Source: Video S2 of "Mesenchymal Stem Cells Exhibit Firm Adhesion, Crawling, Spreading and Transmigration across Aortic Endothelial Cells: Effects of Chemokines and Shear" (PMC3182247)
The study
The authors place mouse bone-marrow mesenchymal stem cells (MSCs, from BALB/c mice) on a cultured layer of mouse aortic endothelial cells (MAECs, a line from p53-deficient mouse aorta) and test how chemokines and shear stress affect the interaction between the two cell types.

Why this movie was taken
It is the flow assay with TNFα-stimulated MAECs (100 ng/ml, 16 hours) and no added chemokine. MSCs were left on the confluent MAEC layer in a microslide for 10 min without flow, then serum-free medium was perfused at 0.1 Pa (1 dyne/cm²) for 2 hours at 37°C. Single-panel phase contrast, no fluorescent marker. At the start of flow the MSCs are the rounded, phase-bright cells; the endothelial cells form the background. The methods give one image every 15 s; there is no printed clock, and the file repeats frames (about 350 distinct of 1050). The flow direction is not marked in the frames. Scale bar 200 µm.

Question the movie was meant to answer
How do the MSCs behave on the endothelial layer once flow is started, in position, shape and brightness?

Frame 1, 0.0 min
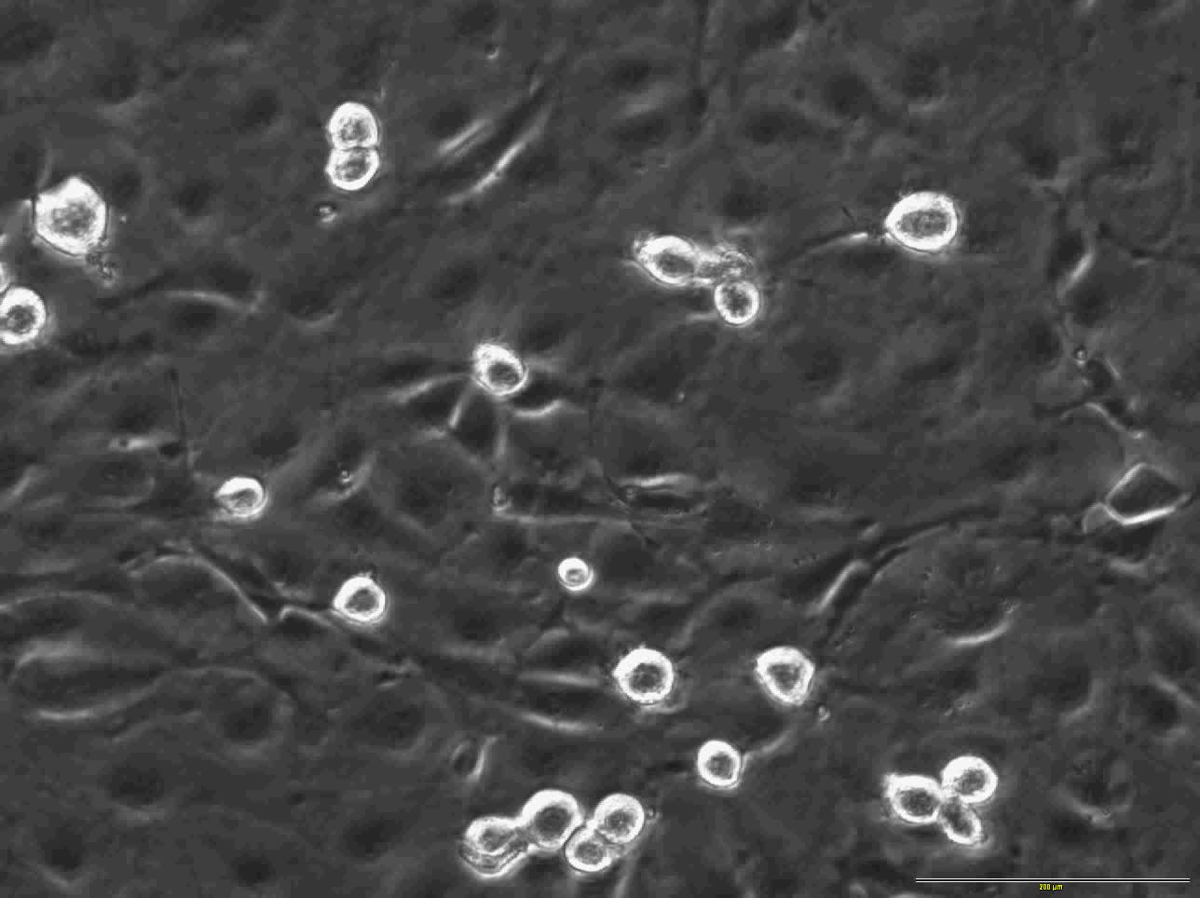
Two cell types meet here: mesenchymal stem cells (MSCs) that have just settled, and a confluent endothelial layer that TNFα has had 16 hours to inflame. In other endothelia, TNFα acts through NF-κB to raise VCAM-1, ICAM-1 and selectins, and MSCs can grip VCAM-1 through the integrin α4β1. These molecules are not visible here, so their role in this layer is an inference. The experiment asks whether contacts made in 10 min without flow can hold against 0.1 Pa of shear, a low, vein-like stress, and whether the MSCs then stay round, spread, crawl or cross the layer.

For now the MSCs are attached or resting, but hardly spread. About twenty stand tall on the monolayer, thick enough to be phase-bright with strong halos, some alone and others in clumps of two to four that probably settled together. Several already have an angular or pointed outline, as in the close-up, which suggests early local adhesion and cortical tension. The endothelial cells lie flat and dark beneath them, with faint nuclei and some raised, bright borders. A few round cells could be dividing or detaching endothelial cells. One frame cannot show how firmly any cell is held.

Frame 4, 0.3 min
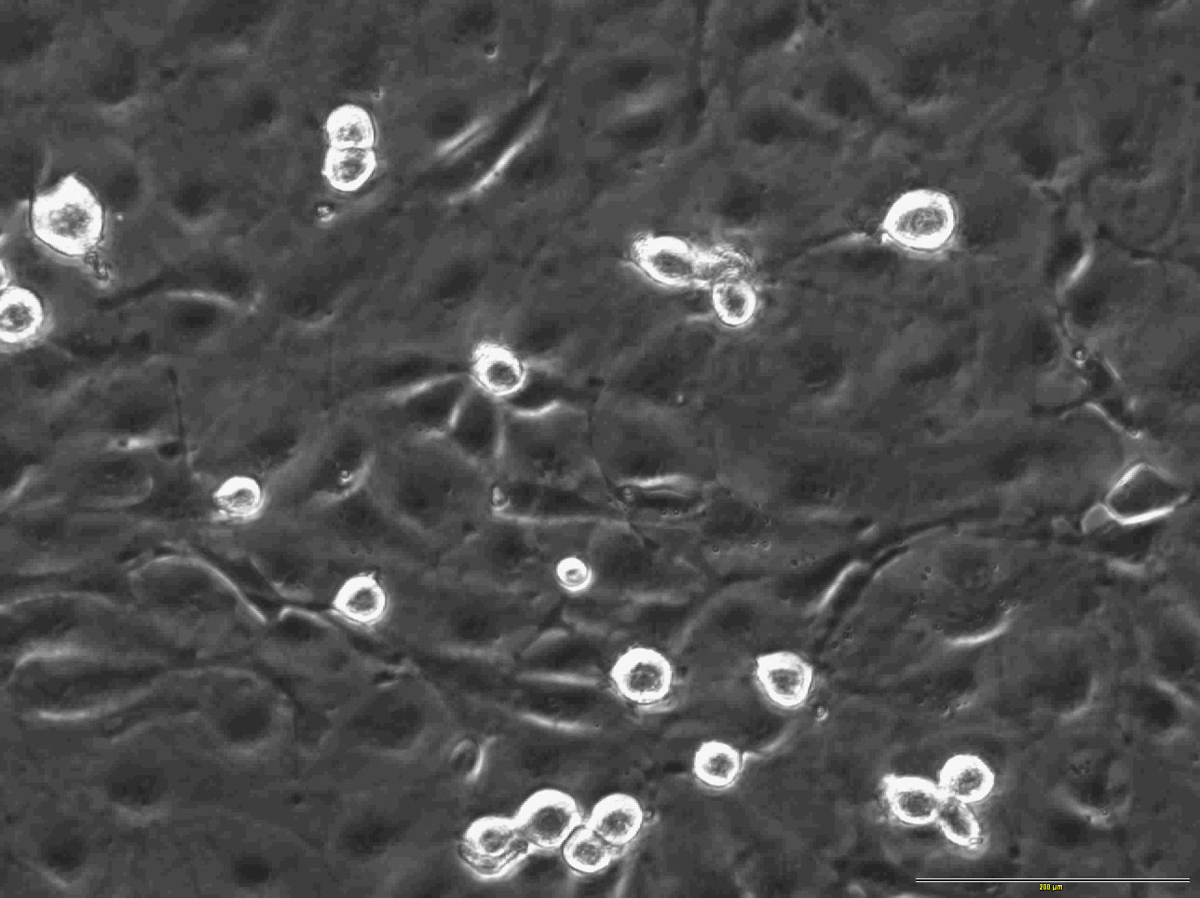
Every MSC keeps its place on the endothelial layer over these roughly 20 seconds: none rolls, detaches or leaves a clump, and none flattens. If flow is already at full strength, which the frames do not show, contacts made during the 10 min rest resist the first pull. At 0.1 Pa, drag on a cell standing this tall should be a few tenths of a nanonewton. Single VLA-4/VCAM-1 bonds between melanoma and endothelial cells break at about 33 pN [PMC13564867], so holding on would probably take many bonds sharing the load.

The tall cells and the endothelial layer beneath them shift together, the layer by about 1 µm and the cells by only slightly more. That is movement of the whole field, and neither crawling nor leaning under drag needs to be invoked. The image as a whole also brightens, so stronger halos are no sign that the cells have changed height. Spreading needs actin-driven protrusion over minutes, so unchanged round shapes are expected this early and do not predict the outcome.

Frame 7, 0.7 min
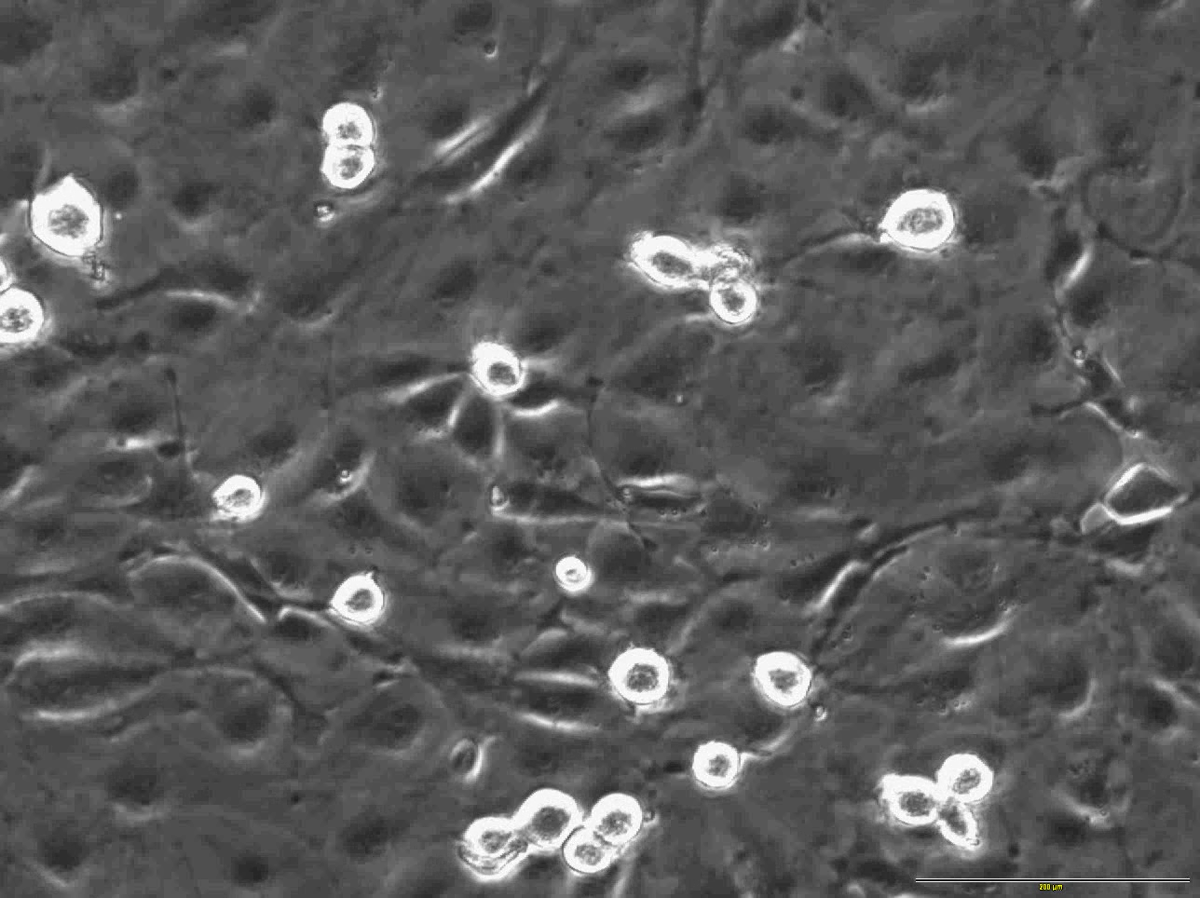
The MSCs still hold their places on the endothelial layer: over another 20 seconds or so no cell detaches or rolls, every clump keeps its members, and none flattens. Their contacts are therefore outlasting the first moments of perfusion, assuming flow is already on.

The endothelial borders and the tall cells again shift together by about 1 µm while the whole picture brightens. The shared movement belongs to the field, so there is no evidence here that drag is bending the cells over or that any of them is crawling.

One lone MSC in the lower part of the layer differs slightly: its angular corner has softened into a rounder outline. It may have withdrawn a small protrusion, or cortical actomyosin tension may have pulled the edge in, although the brighter, thicker halo could hide the corner. Early contact shape is thus probably still adjustable, with no sign yet of sustained spreading.

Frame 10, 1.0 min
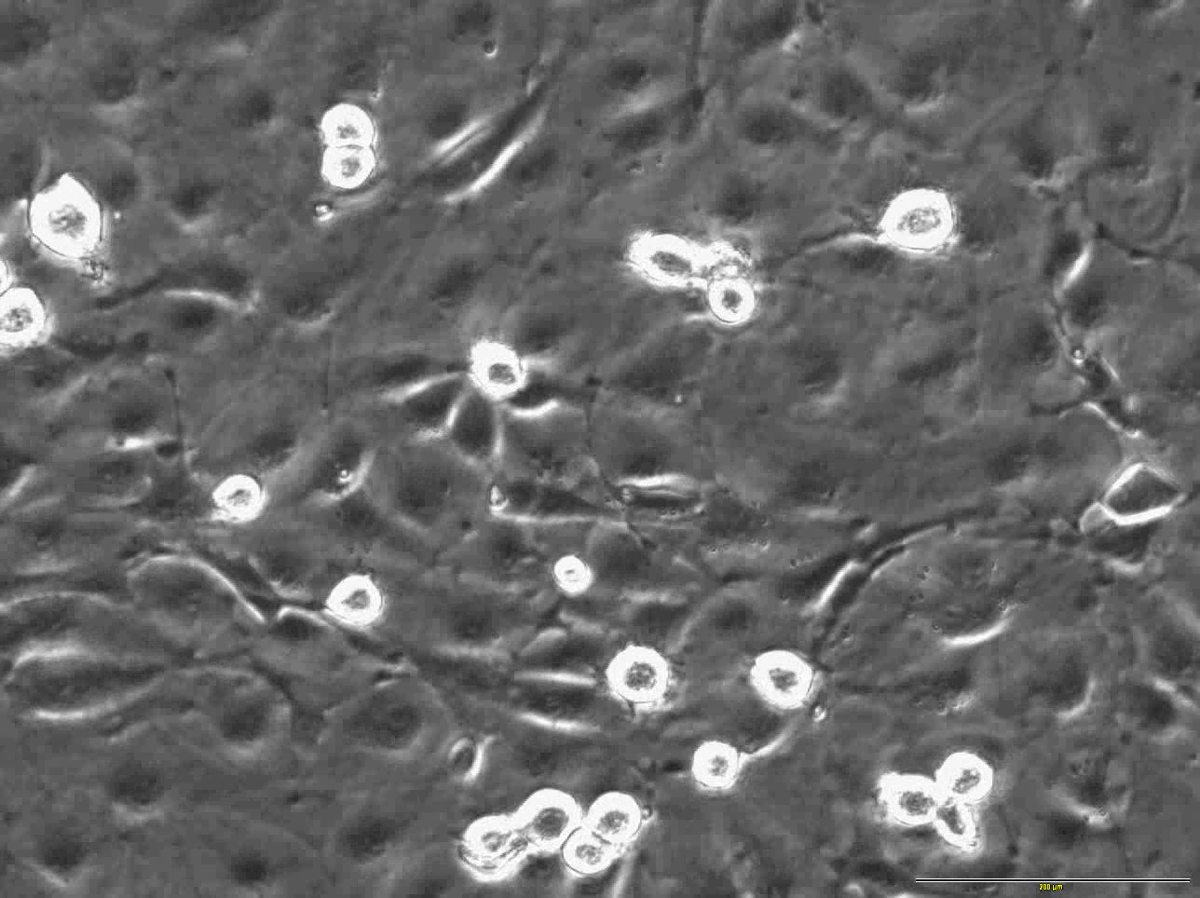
The MSCs are still round and attached: during this interval no cell detaches, rolls or leaves its clump, and none spreads enough to lose its halo. Their grip has therefore lasted about a minute of recording, though the frames still do not show when flow reached full strength.

The field drifts by another 1-2 µm and carries the endothelial borders and the tall cells with it, so this again says nothing about lean or crawling. Detail inside several MSCs fades into white because the image has become about half as bright again as at the start; it does not show that the cells have rounded up or lifted.

One lone MSC, beside a raised endothelial border, has a less distinct pointed tip. It may have drawn in a short protrusion, but the change is small enough for the brighter halo to account for it. Adhesions may be strengthening underneath as more integrins are recruited, as happens in other cells, but steady position alone cannot show that.

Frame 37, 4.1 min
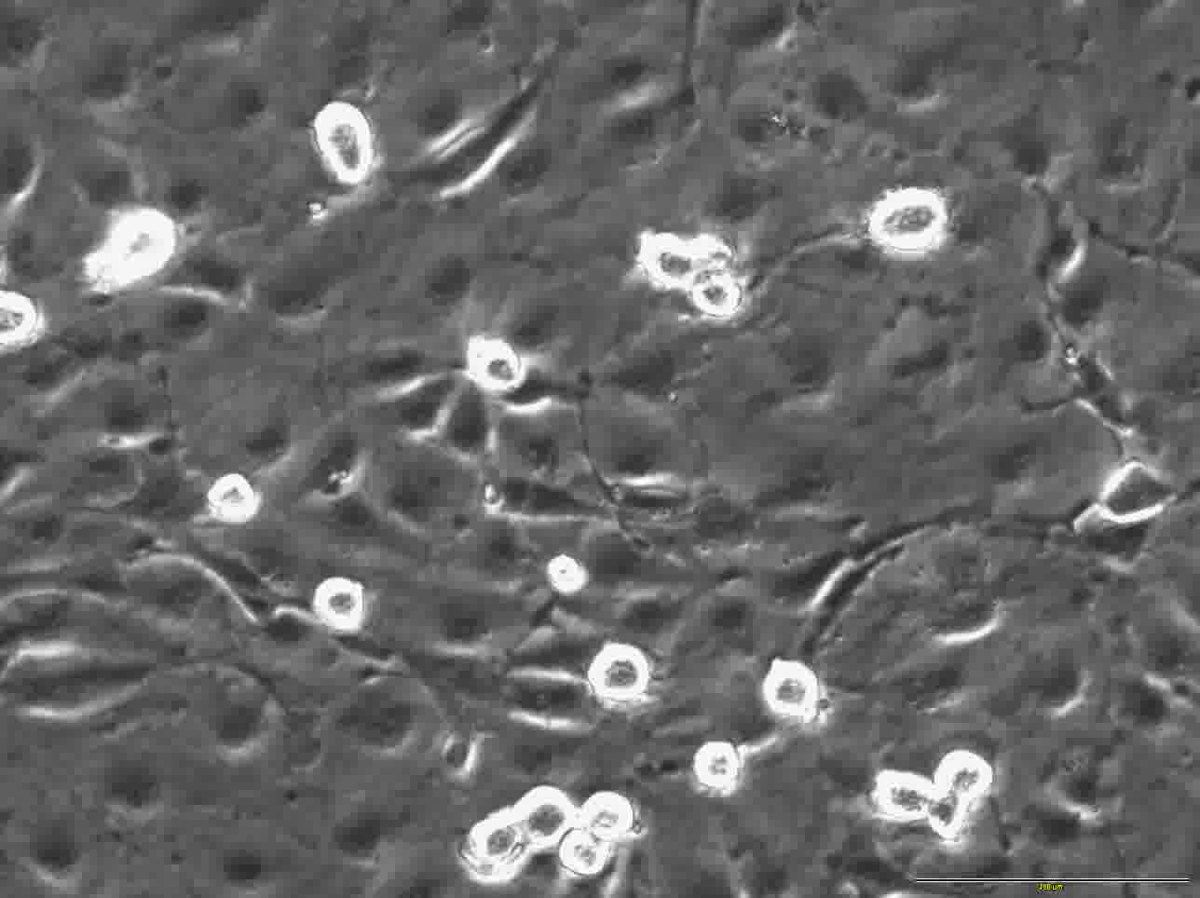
The MSCs stay on the endothelial layer, but their anchorage is now clearly uneven. One large pointed MSC holds its position until about 3.7 min, then swings roughly 50 µm within half a minute while its narrow end stays near the old attachment site. That is too fast for crawling; most of its contacts probably failed and drag turned the body around a remaining tether. The loss of internal detail suggests it has tipped or lifted.

Slower changes look more like cell-driven movement. A lone MSC below moves some 15 µm over about two minutes, against the small drift of its neighbours, so shared lean or refocusing cannot explain it; cortical contraction or short-range crawling could. One three-cell clump tightens, and an MSC pair loses its visible cleft, perhaps by compacting or overlapping. A dividing cell or fusion cannot be judged from outline alone.

No MSC has flattened or lost its halo, so shape is adjusting without spreading.

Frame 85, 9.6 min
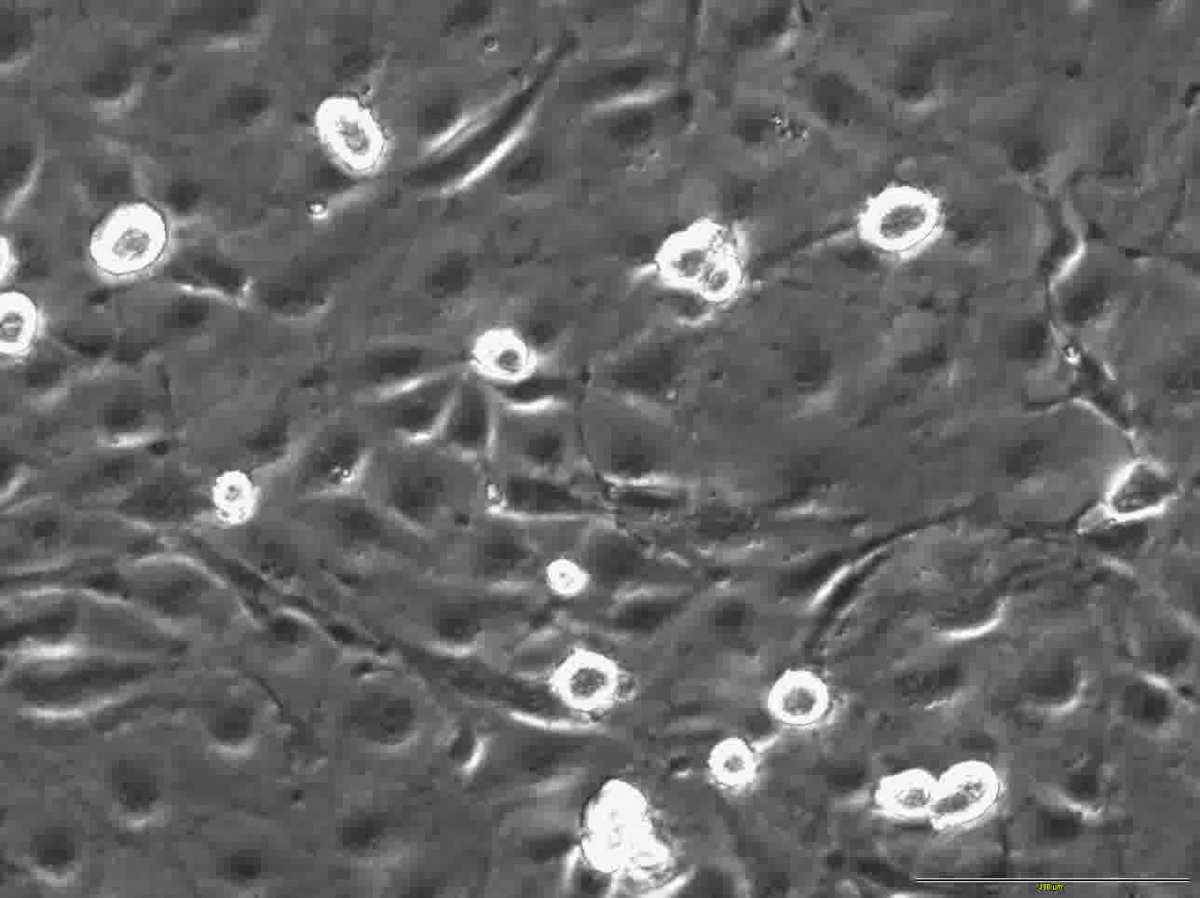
Some MSC contacts are now failing, while others yield and hold. The lone MSC beside the raised endothelial border shifts about 35 µm by 5.0 min and is gone by 6.0 min, so it probably detached and was carried off. The endothelial border there then loses its bright ridge and straightens by 6.9 min, perhaps because that cell relaxed or re-spread.

The four-cell clump holds until 7.8 min, then swings within a minute into a heap at its other end. Its far contacts probably peeled while the remaining ones acted as a hinge. Its shift runs the same way as the lost MSC's, a hint of the flow direction.

The MSC that swung earlier has rounded up and stayed, so partial failure need not mean loss. The MSC at the end of the long endothelial ridge creeps over 20 µm in the opposite direction, and a narrow, granular skirt now shows around its base. Small protrusions there could be pulling it along, although movement of the endothelial cell beneath could also carry it. Slow shifts noted earlier may equally have been yielding anchorage. That skirt is the only low extension seen; no MSC has lost its height.

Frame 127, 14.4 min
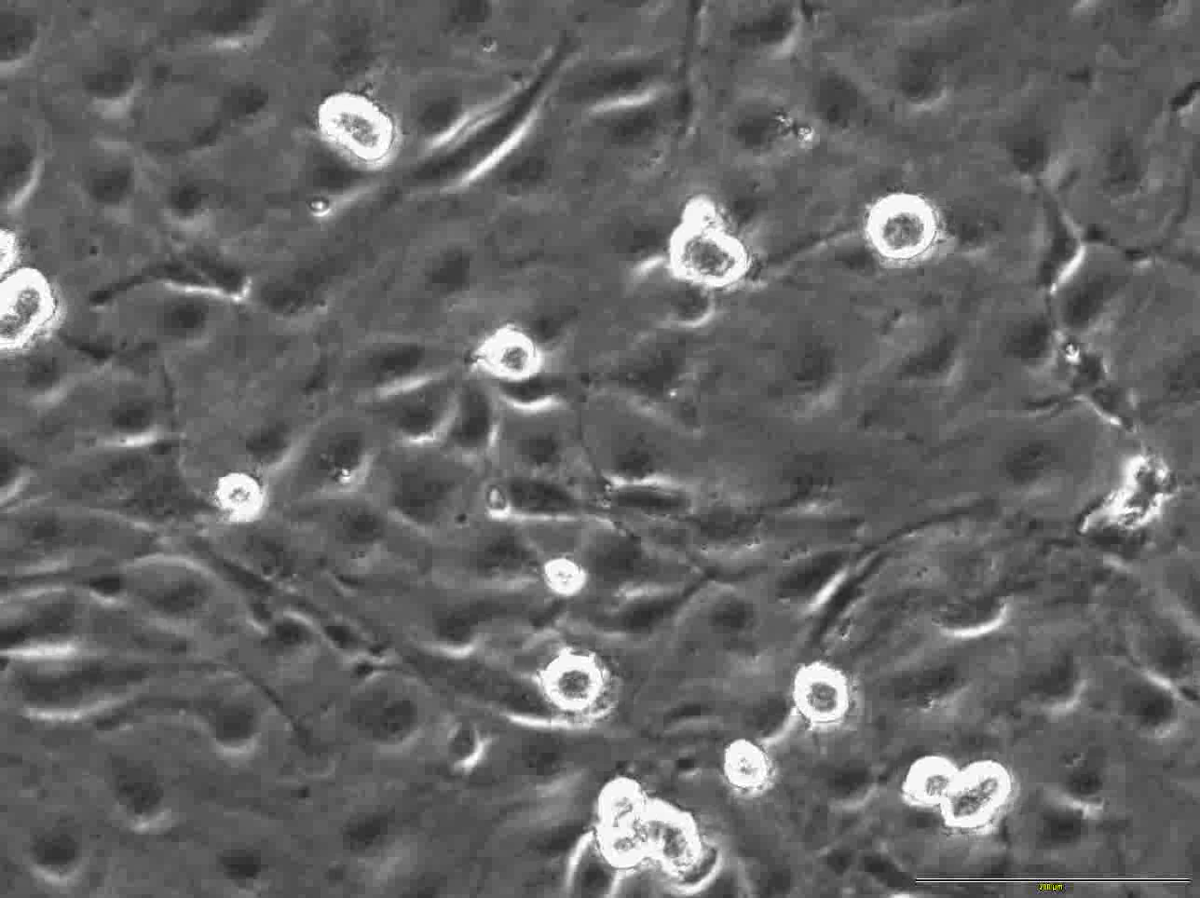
MSC anchorage is still failing one cell at a time, and the slower failures may begin with rounding up. The large lone MSC near the upstanding endothelial border becomes slightly more upright between 9.6 and 12.8 min, then is gone by 13.6 min. It probably lost its last contacts and was carried off. The endothelial border it covered looks intact, so it had been sitting on the layer rather than in a gap.

Other MSCs creep gradually. One in the lower layer and the nearby pair each shift about 15 µm the same way, while the MSC at the end of the long endothelial ridge goes about 10 µm the opposite way, still trailing its granular skirt. Drag alone cannot explain both directions, so weak traction or contraction probably contributes. Another MSC turns from oval to round, and the heaped clump loosens into distinguishable cells.

An angular cell on the endothelial layer turns lumpy from about 12 min. It was flat and dark inside from the start, unlike the freshly settled MSCs, so it may be an endothelial cell. Blebbing from contraction or early death would fit. None of the clearly identifiable MSCs has flattened.

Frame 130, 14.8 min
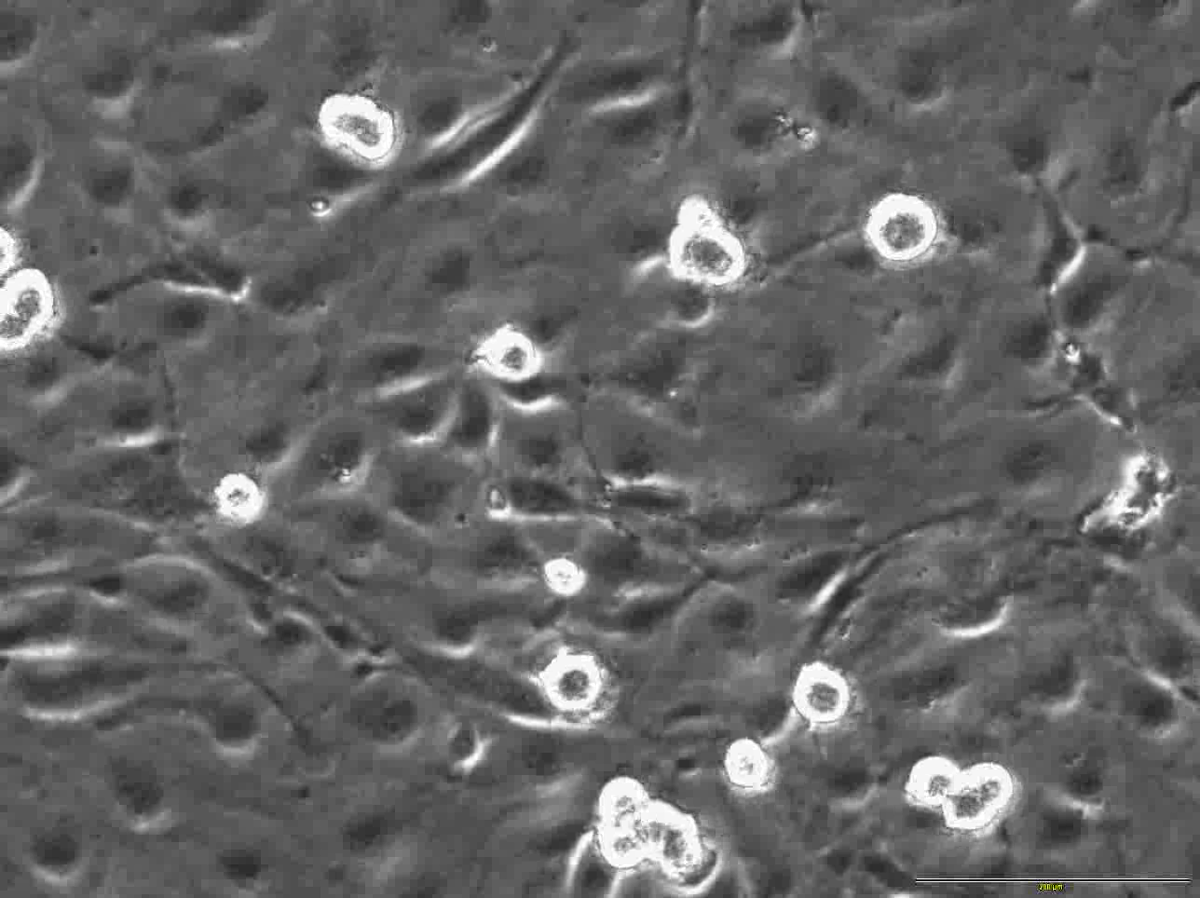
The MSCs hold their grip through this short interval: none detaches, rolls or spreads, and the halos show that they still stand tall on the endothelial layer. Losses so far have come as isolated events separated by quiet spells like this one. That fits contacts that differ from cell to cell and fail when too few bonds remain to share the load, but half a minute of stability does not show that adhesion is strengthening.

The remaining movement is only a few micrometres at most. The small member of the upper central MSC pair leans slightly away from its former position over its larger partner, while the lower pair shifts by about 2 µm the other way. Local contraction or yielding contacts could do this, but the changes are near the limit of what can be read. The lumpy cell keeps its outline, so nothing here separates active blebbing from early death.

